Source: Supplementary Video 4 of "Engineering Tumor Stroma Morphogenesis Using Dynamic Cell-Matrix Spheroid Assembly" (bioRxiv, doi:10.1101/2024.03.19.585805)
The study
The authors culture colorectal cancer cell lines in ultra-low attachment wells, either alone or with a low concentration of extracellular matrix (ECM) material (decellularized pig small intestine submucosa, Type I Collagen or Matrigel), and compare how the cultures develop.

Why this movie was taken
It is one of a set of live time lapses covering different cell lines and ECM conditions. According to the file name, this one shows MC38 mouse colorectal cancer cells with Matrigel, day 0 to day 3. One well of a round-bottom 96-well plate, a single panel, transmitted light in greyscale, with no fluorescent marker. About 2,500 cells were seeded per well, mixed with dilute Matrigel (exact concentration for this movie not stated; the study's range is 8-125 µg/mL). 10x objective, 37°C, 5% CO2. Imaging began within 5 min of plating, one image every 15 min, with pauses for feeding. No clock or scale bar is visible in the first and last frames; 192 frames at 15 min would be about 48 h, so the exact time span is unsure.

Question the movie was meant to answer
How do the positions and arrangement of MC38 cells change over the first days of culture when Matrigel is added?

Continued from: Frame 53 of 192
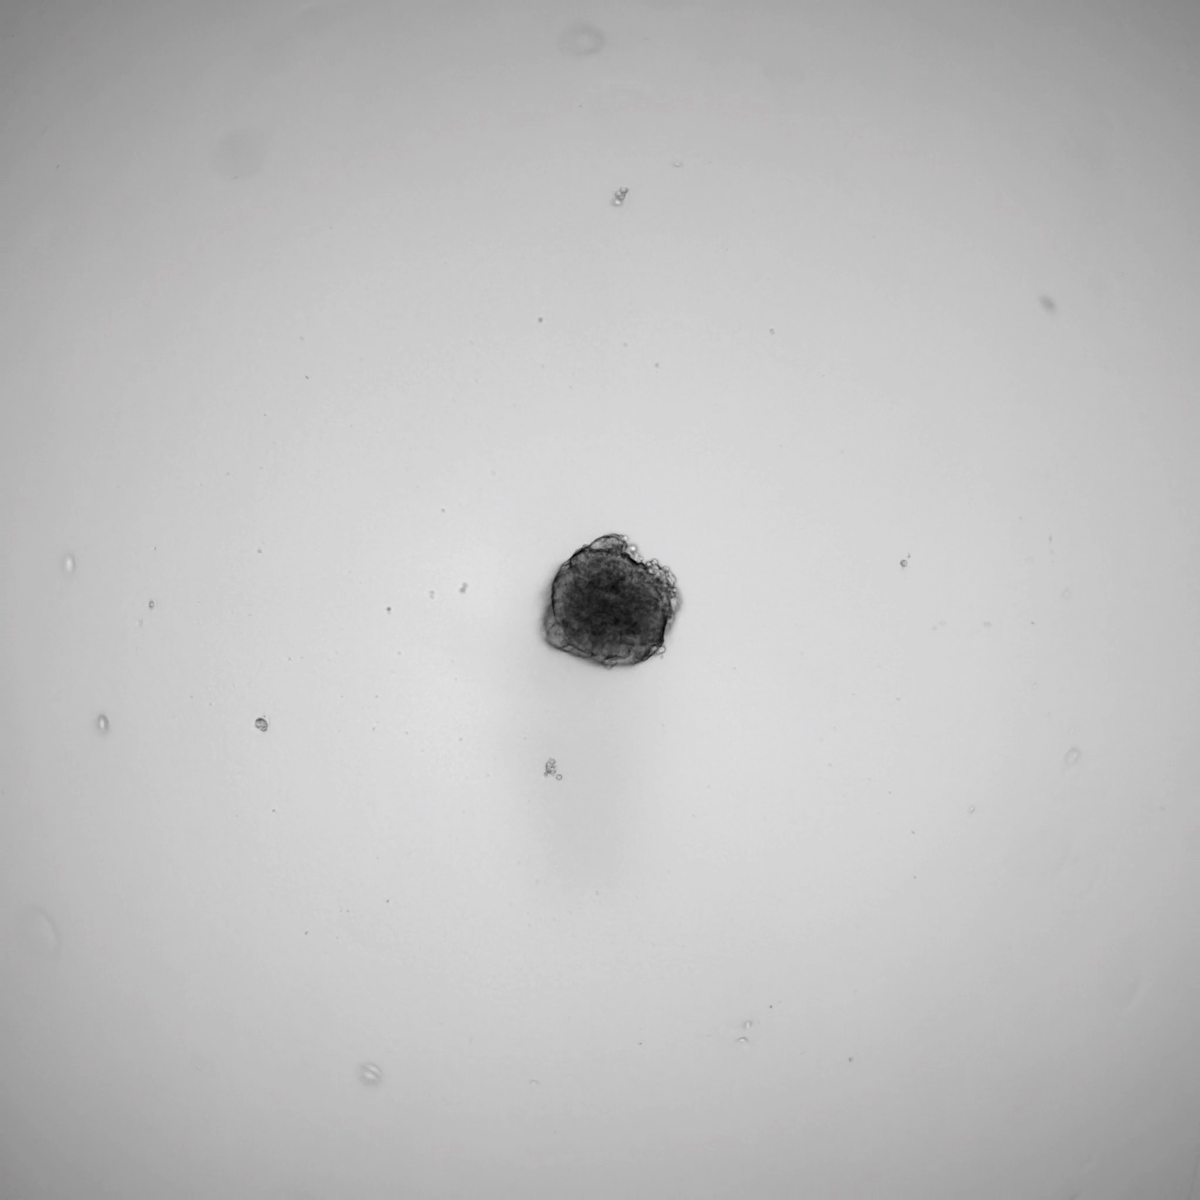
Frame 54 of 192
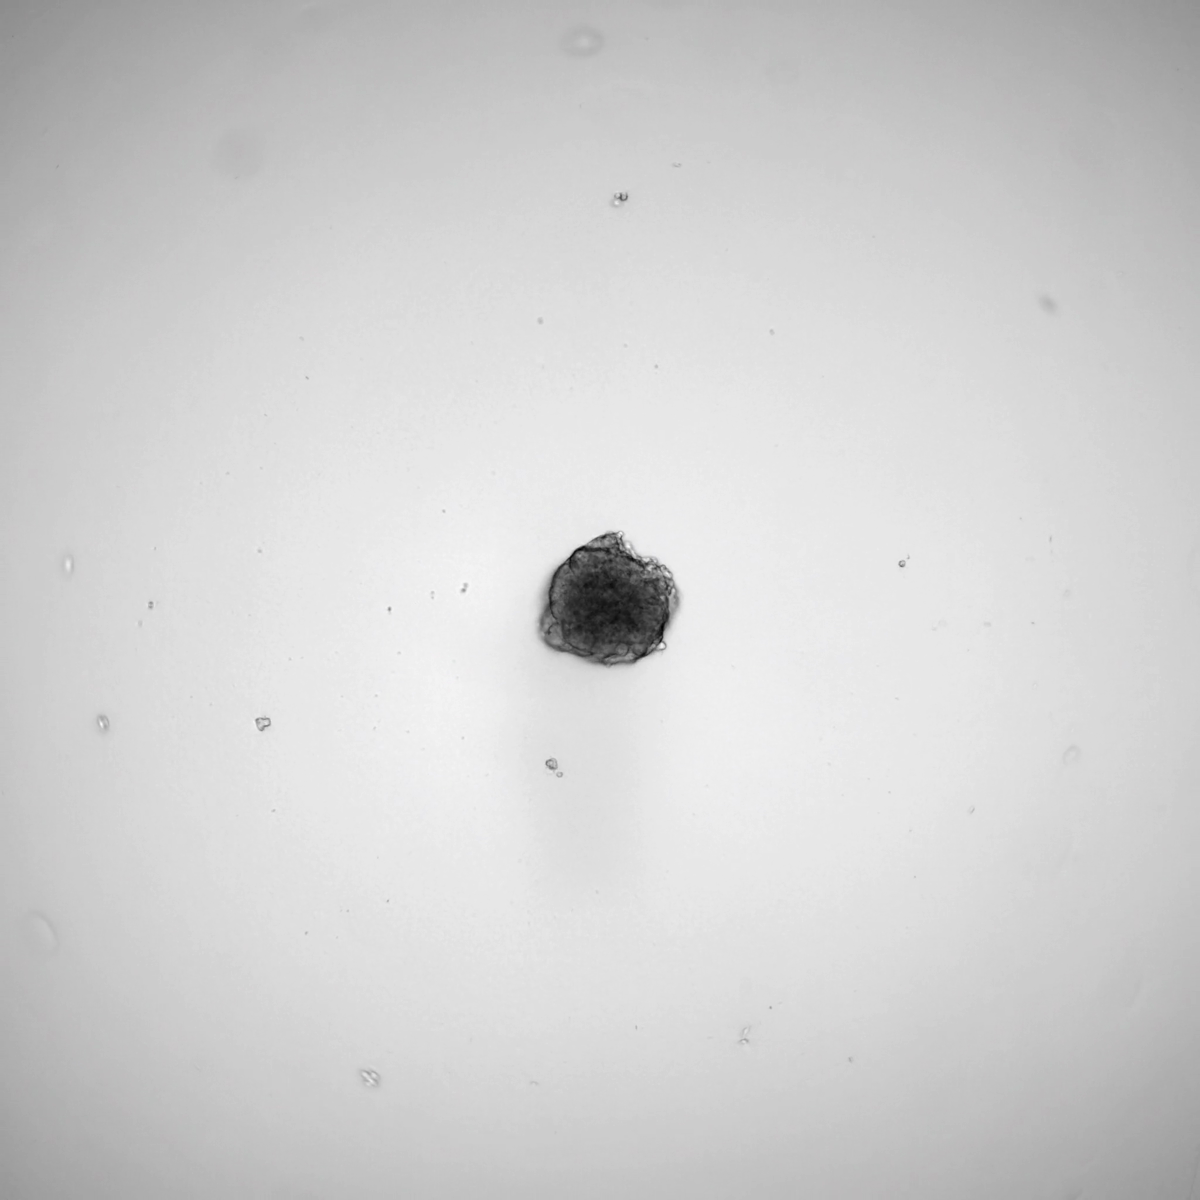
The MC38 spheroid keeps its size and overall architecture over this single interval. The bead-like round cells still line the notch, and the notch stays open, so these loosely attached cells have not yet been drawn into the surface layer. Their outlines look softer on one side and the neighbouring shoulder looks more pointed. Uneven cortical tension along the rim could draw out such a point, but a slight focus change would look similar.

The separate group nearby goes from several lobes to one compact clump, with its small detached body still alongside. It had been just as compact shortly before, so this is another turn in a repeated cycle of rounding and loosening. Such reversibility fits a few live, motile cells held by weak contacts better than a one-way collapse of dying cells. A second small group farther off changes in the opposite sense, from a ball to a lobed shape, so the clusters are not compacting together. Each seems to rearrange independently through its own adhesion and cortical tension.

The brighter view reflects illumination alone and does not mark a biological change.

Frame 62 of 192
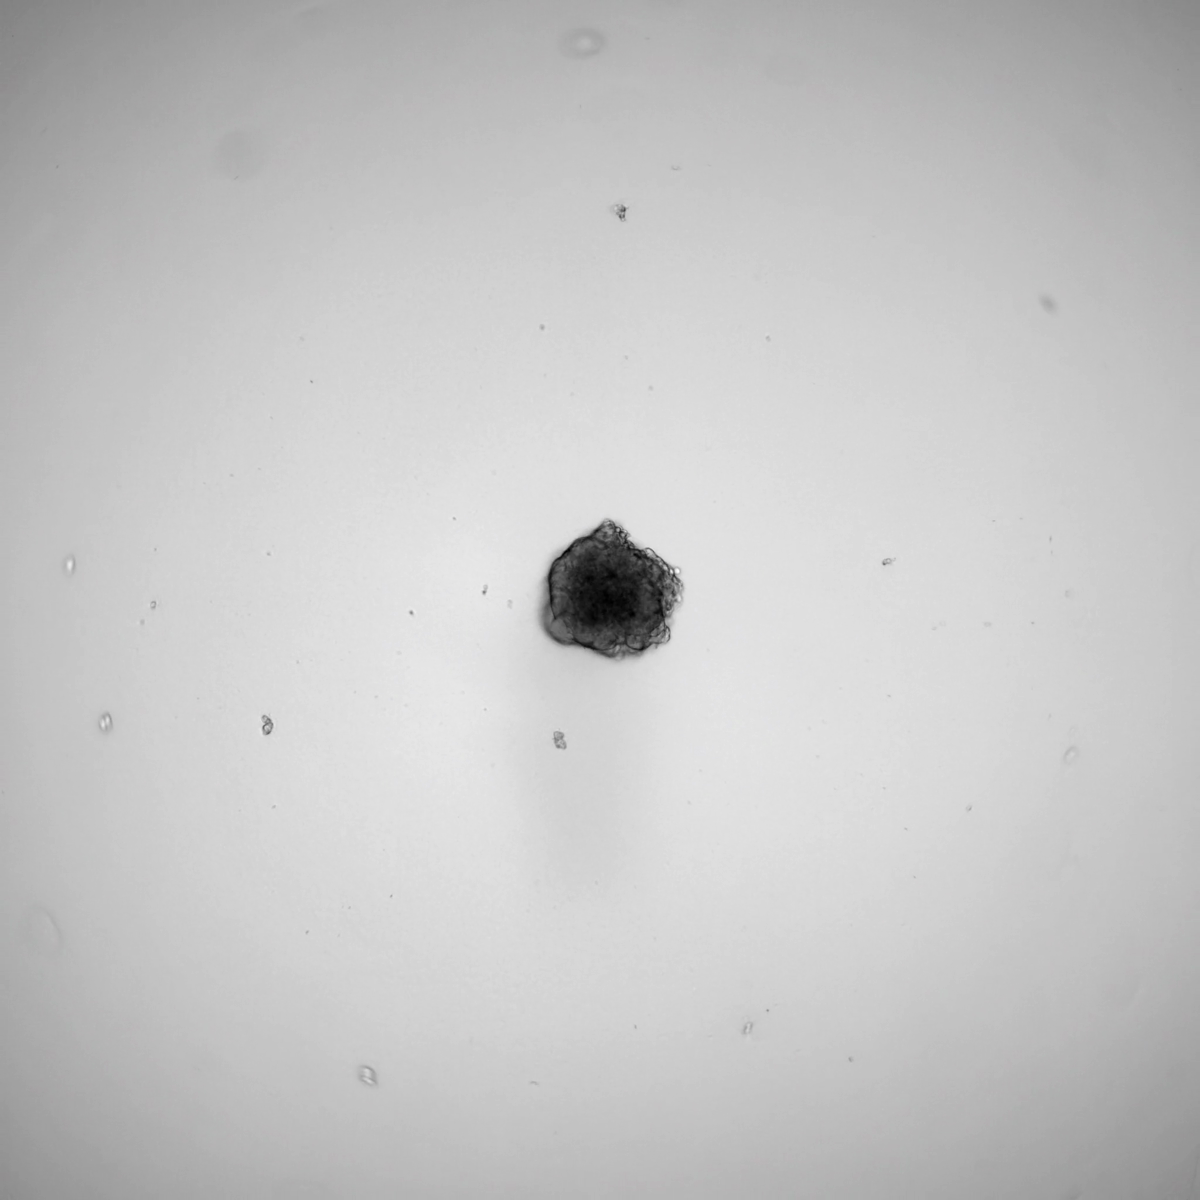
The MC38 spheroid is remodelling its surface without getting smaller: over about two hours the notch largely fills into a straighter, bumpy flank while the footprint stays nearly constant. Local rearrangement, perhaps with some surface growth, fits better than renewed whole-body contraction. Round cells stay distinct along this flank and become prominent at the neighbouring peak and part of the lower rim. The notch is therefore filling faster than its lining cells flatten; rounding for division, weak adhesion or cell shedding could each keep them round. The opposite flank stays smooth, so the surface remains uneven. The core looks denser, although slightly dimmer light contributes.

In the nearby satellite, the small detached body rejoins the clump, which elongates and then shows several rounded lobes. Its cells therefore still separate and re-adhere, and its compaction was not stable; division is possible but unproven. It and several small bodies on other sides drift slowly inward. Such convergence probably reflects sliding down the curved well or fluid flow, rather than directed crawling, and none is seen joining.

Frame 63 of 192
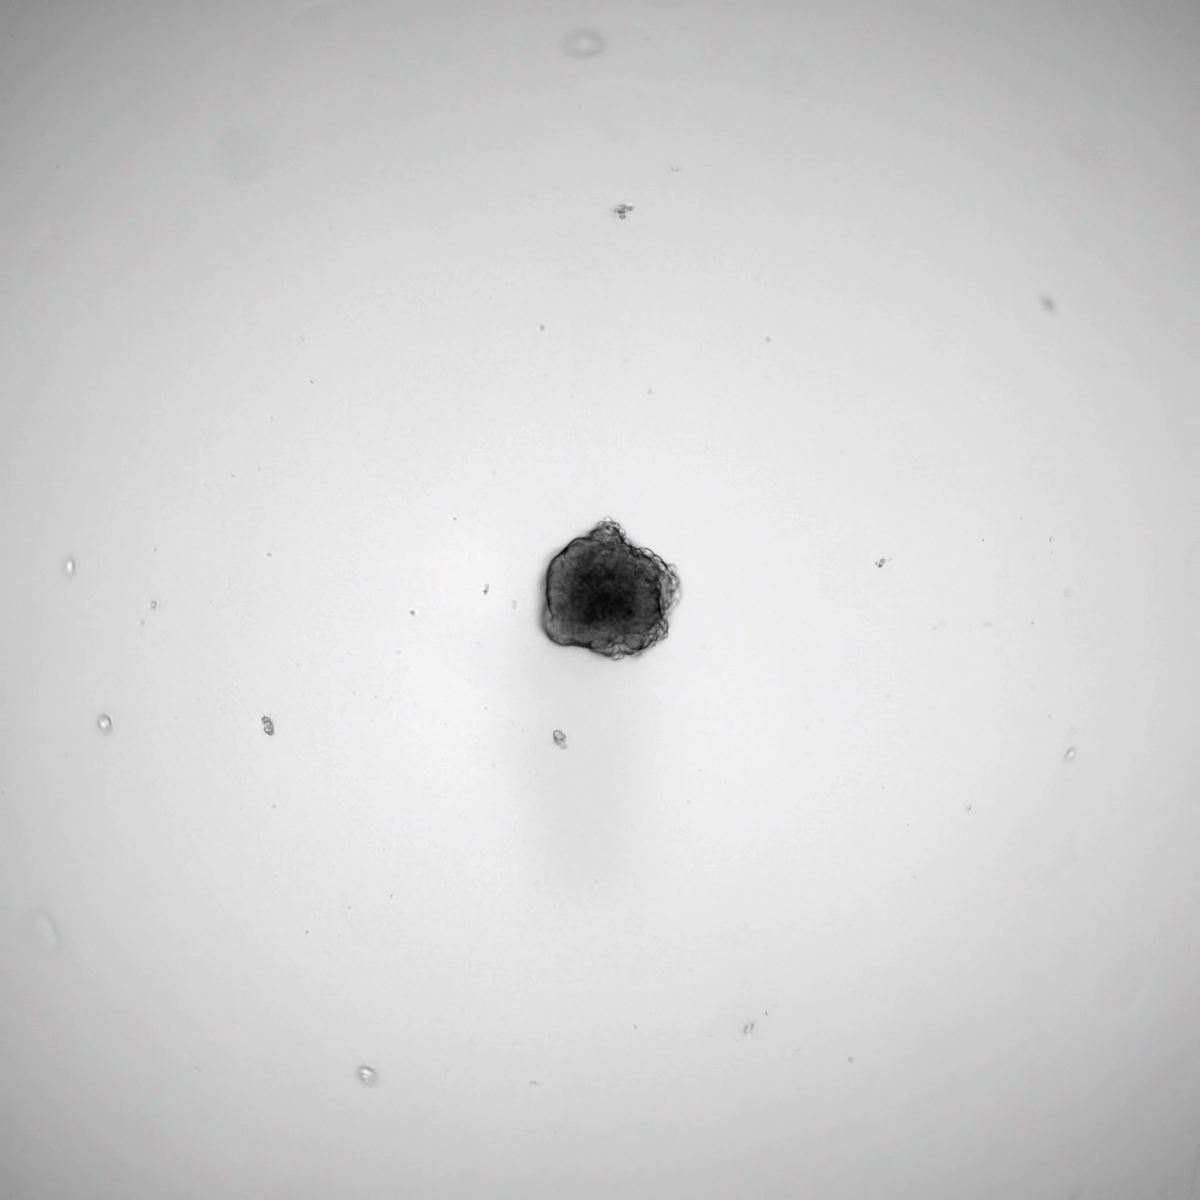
The MC38 spheroid does not change its overall size over this short interval, and it still consists of a dense body with a looser fringe. A sharp inner edge now separates the dense body from a paler cap of round cells on the bumpy flank, and the peak narrows at its base into a small knob tipped with bright, round cells. These fringe cells may be less adhesive, rounding for division, or dying and being excluded; nothing is seen detaching. On the smooth side, the translucent lower shoulder blends into a broader, continuous contour. Strong adhesion and cortical tension could hold cells there in one smooth sheet.

Both edges change together within one interval, so a focus shift or slight roll may have exposed them; this is weak evidence for new sorting of cells.

The nearby satellite changes from two lobes to one rounded body with smaller pieces beside it, so its cells remain loosely arranged. The paler core goes with brighter illumination and is not evidence of loosening.

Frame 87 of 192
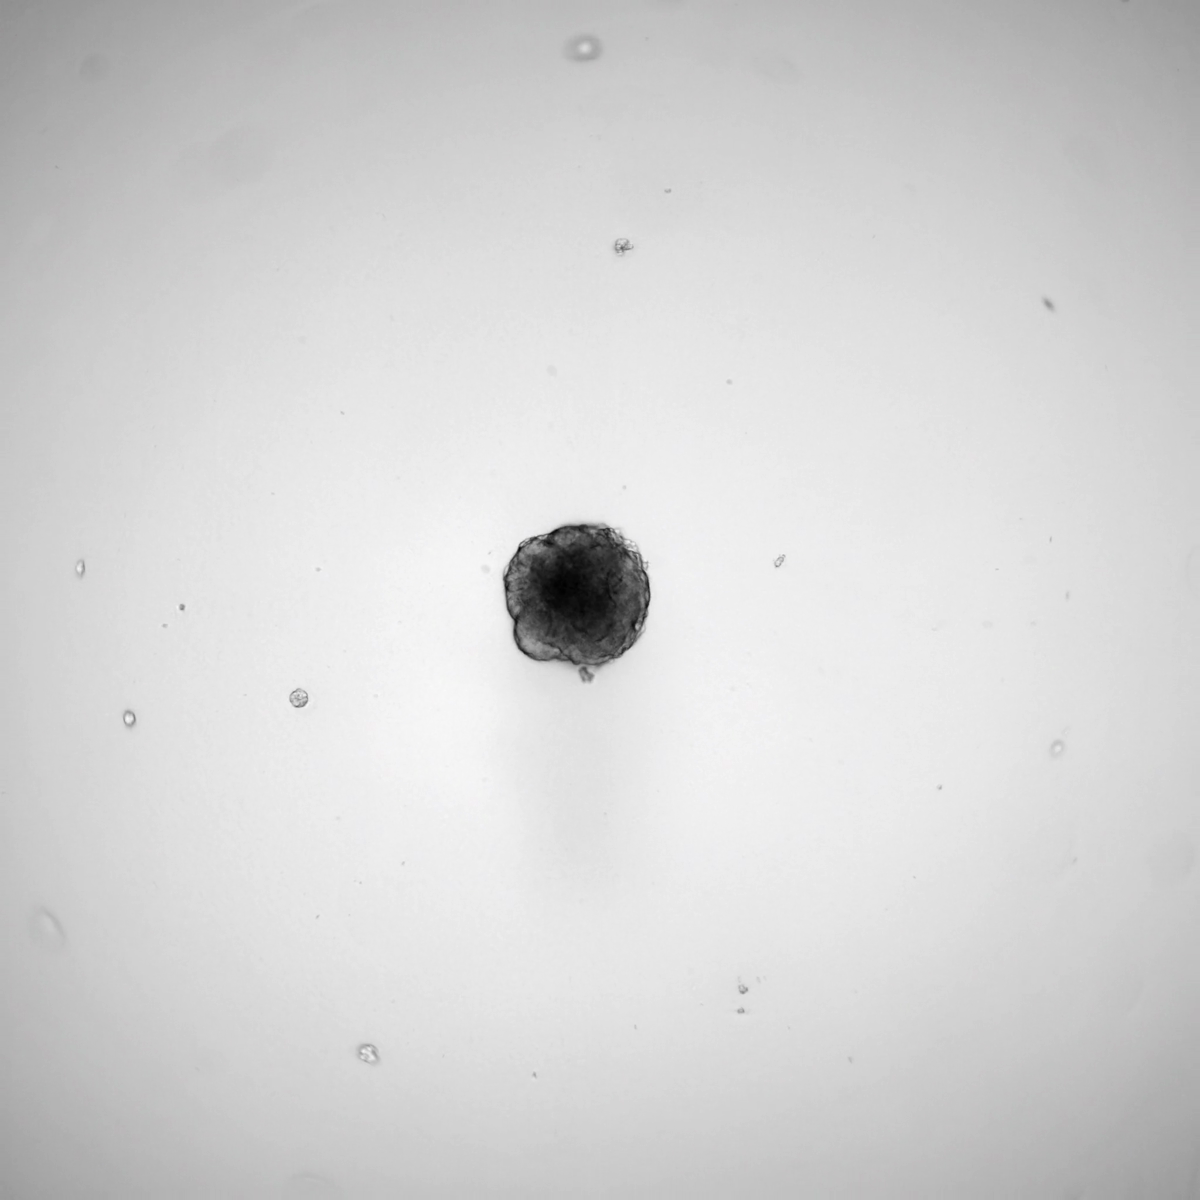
The MC38 spheroid has largely absorbed its loose fringe and begun to enlarge. Over about six hours the knob sinks into the body, then most of the paler cap becomes continuous with a smoother rim, leaving round cells mainly on one upper flank. Most fringe cells were therefore being taken in, so death or exclusion is a less likely explanation for them.

The footprint rises by roughly a fifth while the core darkens, which fits proliferation better than flattening, although incorporated fringe cells contribute. An isolated group off to one side enlarges by a similar fraction without visibly gaining neighbours, and more cell outlines appear within it. That favours division, although no individual division is resolved. Rounding is incomplete: the translucent lower shoulder becomes a distinct lobe behind a notch, perhaps through local growth or uneven cortical tension. Its persistence argues against a large roll having simply hidden the fringe.

The nearby satellite moves steadily in and now appears to touch the spheroid, though fusion isn't shown. Clumps on several sides also converge, consistent with sliding down the well, and one rounds into a tiny spheroid of its own.

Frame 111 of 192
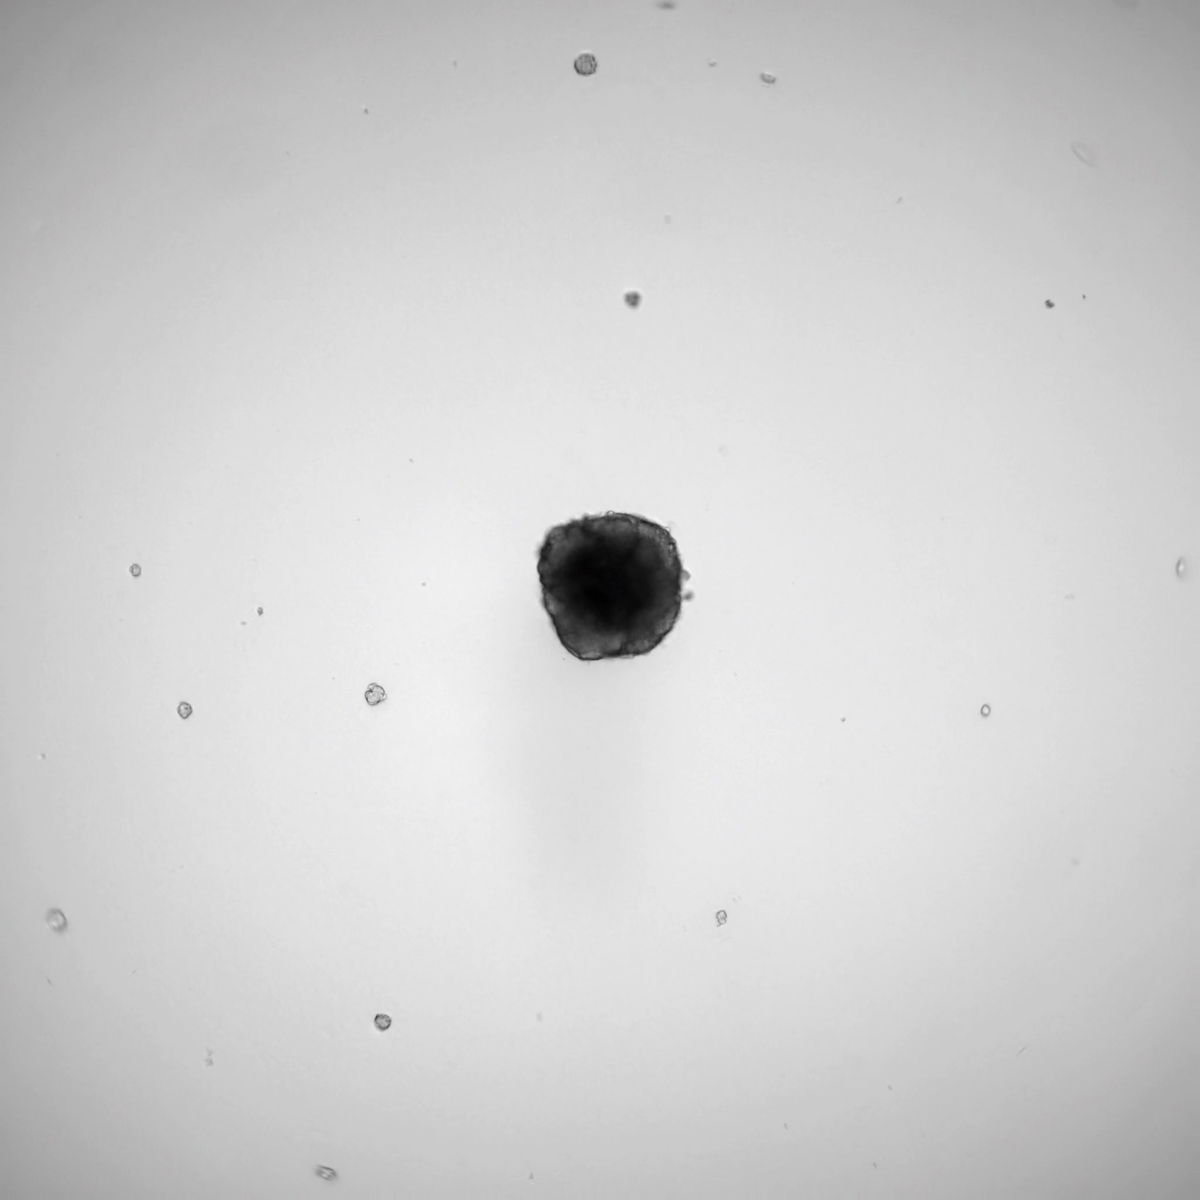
The MC38 spheroid is thickening or packing inward while its footprint stays nearly constant over about six hours. Its dark core spreads toward the rim, and the translucent lower shoulder is lost into a blunter, squarish outline. Continued division, tighter packing, or both could increase light absorption this way. The isolated group to one side, which touches nothing, still enlarges by almost a third and shows more cell outlines. Cells in this well are therefore probably still dividing, and in the large body the added cells may be building depth instead of width.

Surface change is partly ambiguous. Round cells become less obvious on the upper flank where they had persisted and appear on the opposite one. The spheroid also drifts by about a quarter of its diameter, mostly in the second half, so rolling could expose different sides as well as real rearrangement.

The touching satellite loses its separate outline within an hour, probably joining the surface. Another clump reaches the flank late and remains as distinct bodies there. Other groups still converge from several sides, supporting sliding down the well. They vary between rounded and lobed shapes, so small groups differ in cohesion.

